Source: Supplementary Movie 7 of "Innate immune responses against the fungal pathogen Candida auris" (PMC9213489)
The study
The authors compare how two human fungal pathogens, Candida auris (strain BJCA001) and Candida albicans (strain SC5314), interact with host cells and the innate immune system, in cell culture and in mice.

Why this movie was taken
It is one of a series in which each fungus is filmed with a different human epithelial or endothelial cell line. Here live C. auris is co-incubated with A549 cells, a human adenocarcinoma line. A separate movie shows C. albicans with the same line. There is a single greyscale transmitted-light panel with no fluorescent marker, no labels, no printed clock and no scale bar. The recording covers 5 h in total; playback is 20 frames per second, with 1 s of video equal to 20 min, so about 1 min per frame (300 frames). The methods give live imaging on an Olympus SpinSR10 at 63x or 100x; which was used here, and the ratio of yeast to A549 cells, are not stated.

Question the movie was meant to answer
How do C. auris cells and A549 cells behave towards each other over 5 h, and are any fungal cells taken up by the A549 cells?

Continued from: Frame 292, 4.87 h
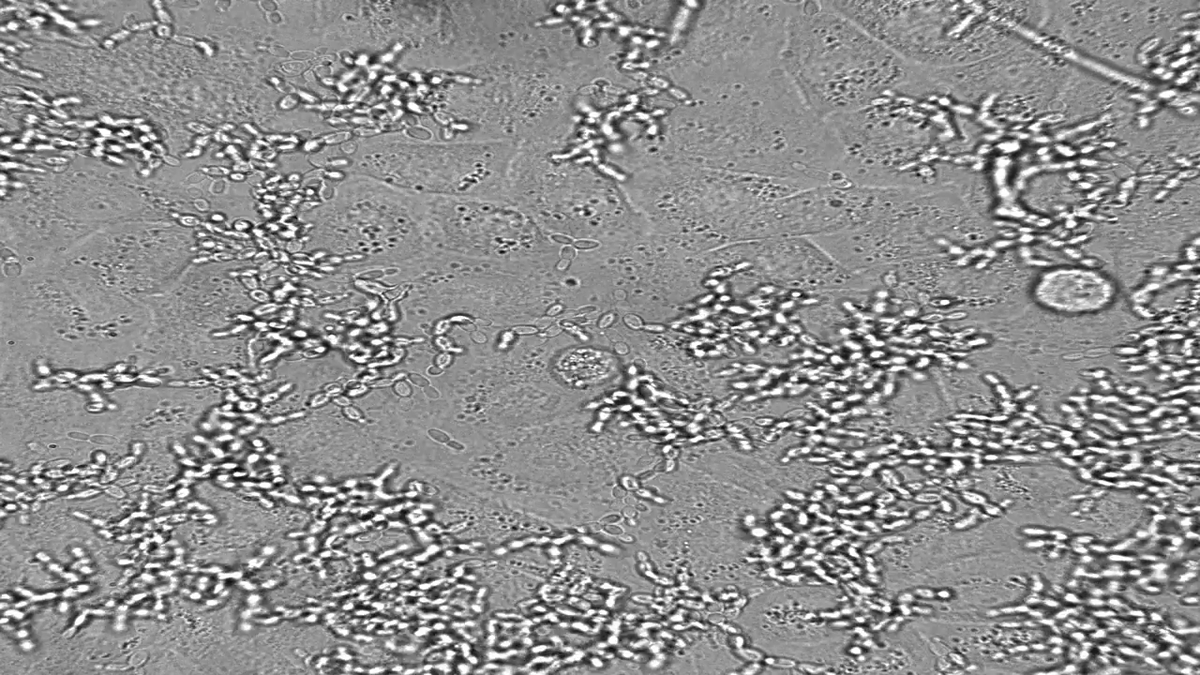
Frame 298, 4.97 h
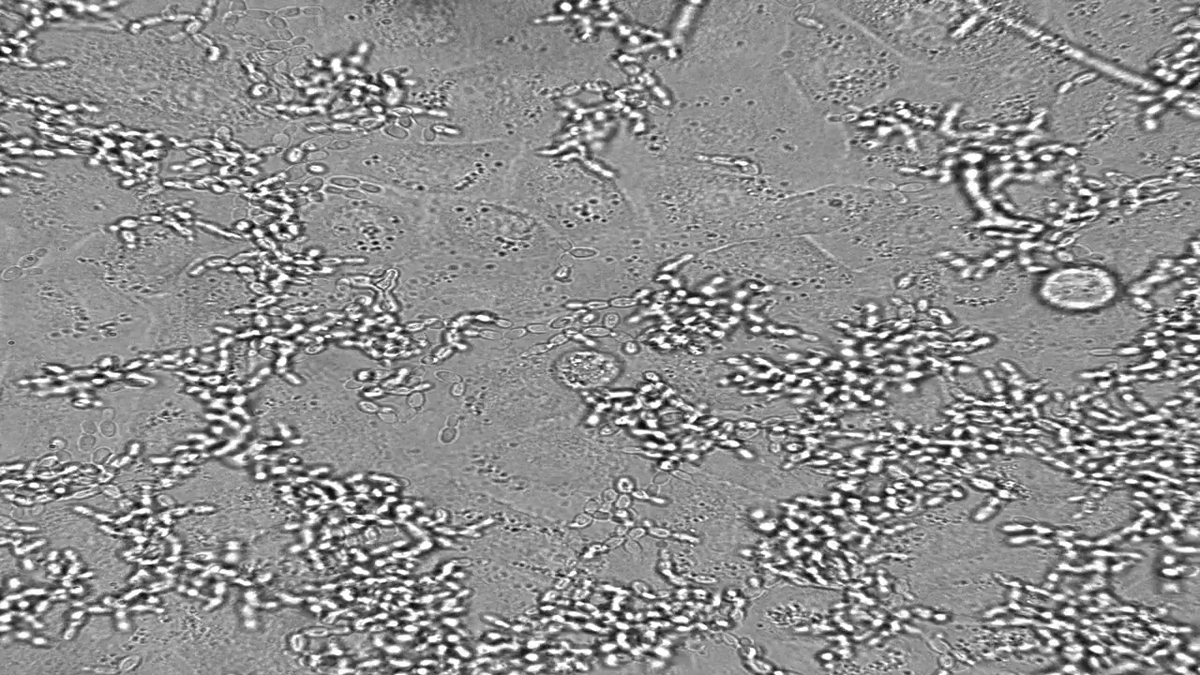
C. auris clusters are still breaking and joining as the film nears its end. The compact mass right of the central A549 cell completes the split begun in the last note, its two lobes clearly apart by 4.95 h. The long arm of the large lower mass is lost, leaving a small branched group free beyond it, and the bridge captured beside the left column also fails. Meanwhile the upper-left network joins that column. Probably fluid drag is still breaking weak junctions while branched edges catch.

The right-hand rounded A549 cell is touched again on its flank from about 4.88 h, with branches still at its upper edge, yet stays smooth and round. The central cell keeps its contact below. Neither forms a visible engulfing cup.

The side branch on the upper-right strand has lengthened since about 4.3 h while staying at the same point, so this strand is a growing filament.

Over nearly 5 h, the fungus has multiplied mainly as attached yeast, with a few filaments, without general retraction of the epithelium and without demonstrable uptake. Unlabelled images cannot exclude rare internalised yeasts or injury that leaves A549 shape unchanged.

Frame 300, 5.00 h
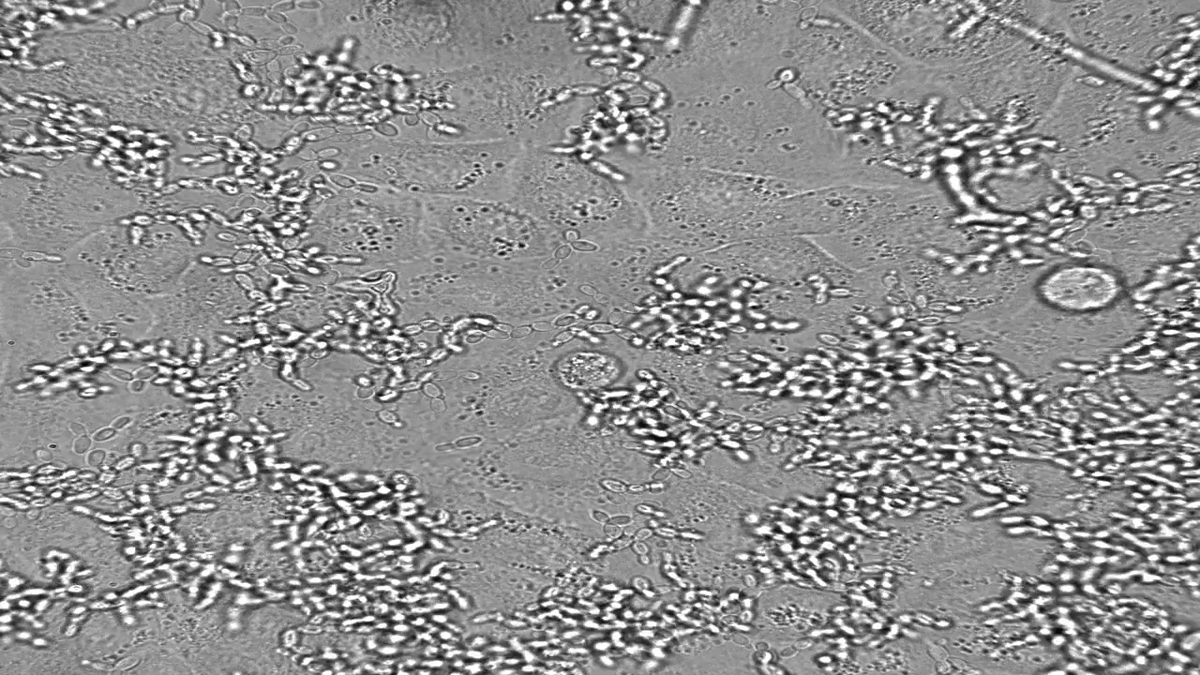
C. auris ends the film mainly as loosely linked budding yeast, with fluid probably still moving its pieces. Small groups appear over the upper and right-central sheet at 4.98 h and have moved or gone by 5.00 h, while the A549 granules beneath stay put; only drift is that fast. On the left, the curved chain reaching toward the central A549 cell and the small group beneath the three-lobed body both join the left mass by 4.98 h and hold. The free branched group beyond the large lower mass comes apart, and the upper-middle cluster folds more compactly. Capture and breakage therefore continue together. The upper-right strand, now bearing a side branch, stays straight among the moving clusters, so it is a filament held in place, not a drifting yeast chain.

The right-hand rounded A549 cell loses contact along its upper edge by 5.00 h as those branches lift away, while yeasts stay close against its flank. It remains smooth, so that contact too was external and reversible. The central cell keeps its cluster below, without a visible engulfing cup. The sheet still shows no general retraction, and no uptake is demonstrated over the 5 h.

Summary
The fungus multiplies over this A549 sheet mainly as budding yeast whose daughters stay attached. Scattered mother-bud pairs and short chains at 0 h become branched clusters by about 1.3 h. From about 2.3 h, and especially after 3.2 h, the clusters also break, drift, collide and catch on one another within minutes, far faster than budding. Fluid motion acting on weak cell-cell links probably drives this, since A549 granules beneath drifting clusters stay still. A few smooth, unpinched filaments also grow: one at the upper middle from about 1.0 h, one at the upper right from about 2.4 h, and a third at the upper middle from about 4.0 h. By 5.00 h, large loose aggregates cover much of the lower and right-hand sheet.

The A549 cells respond little in visible form. Most remain flat and granular. A cell with yeasts on both flanks furrows at about 0.3 h and its two halves respread by about 0.5 h; another beside yeast chains divides by 1.59 h and starts respreading by 1.91 h. Its neighbour probably divides too. Two cells stay rounded to the end, but they were already round at 0 h, so the filmed contact did not cause this. The sheet shows no general retraction, although metabolic injury or membrane leakage would not necessarily show without a label.

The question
The movie answers this partly. It clearly shows fungal multiplication, aggregation and repeated, reversible contact with A549 cells that mostly keep their shape. I saw no engulfing cup or demonstrable uptake. The right-hand rounded cell was touched from about 1.17 h, lost that cluster by 3.18 h, was touched again from above by 3.66 h and lost that upper contact by 5.00 h. Yeasts over the central cell's upper margin swung clear by 4.03 h, so they were outside it. In the companion C. albicans film, by contrast, hyphae dominate and form a dense mesh over the same cell line.

Rare uptake cannot be excluded: in one unlabelled plane, yeasts above, below and inside a flat cell look alike, and dense clusters hide part of the sheet at the end.

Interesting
First, aggregates grow by capture as well as budding. In other work C. auris forms both adhesin-dependent aggregates, which protease loosens, and clusters from failed cell separation, which it does not (PMC10957086). Both could act here, as could simple tangling. I am confident about the capture, unsure of the cause. Two differently labelled populations, with and without flow, plus protease treatment or adhesin mutants, could separate these.

Second, the upper-right strand advances steadily at roughly four yeast-lengths an hour and puts out a side branch from about 4.3 h, so it is a growing filament, not a sliding fibre. Its identity is open. Ordinary BJCA001 yeast did not filament in culture, though filamentous forms arose after passage through mice (PMC6258701); another fungus in the culture is equally possible. The swollen cell with rod-like partners at 0 h and the three-lobed body, clear by about 1.3 h, could belong to the same minority or be division defects. Recovery and sequencing, with chitin and nuclear stains, would tell.

Third, at least two A549 cells completed division beside yeast, yet two others stayed round for 5 h. Contact evidently does not always block mitosis; the persistent cells could be arrested, dying or poorly attached. There is no uninfected control. Histone and viability markers, with and without fungus, would test it.

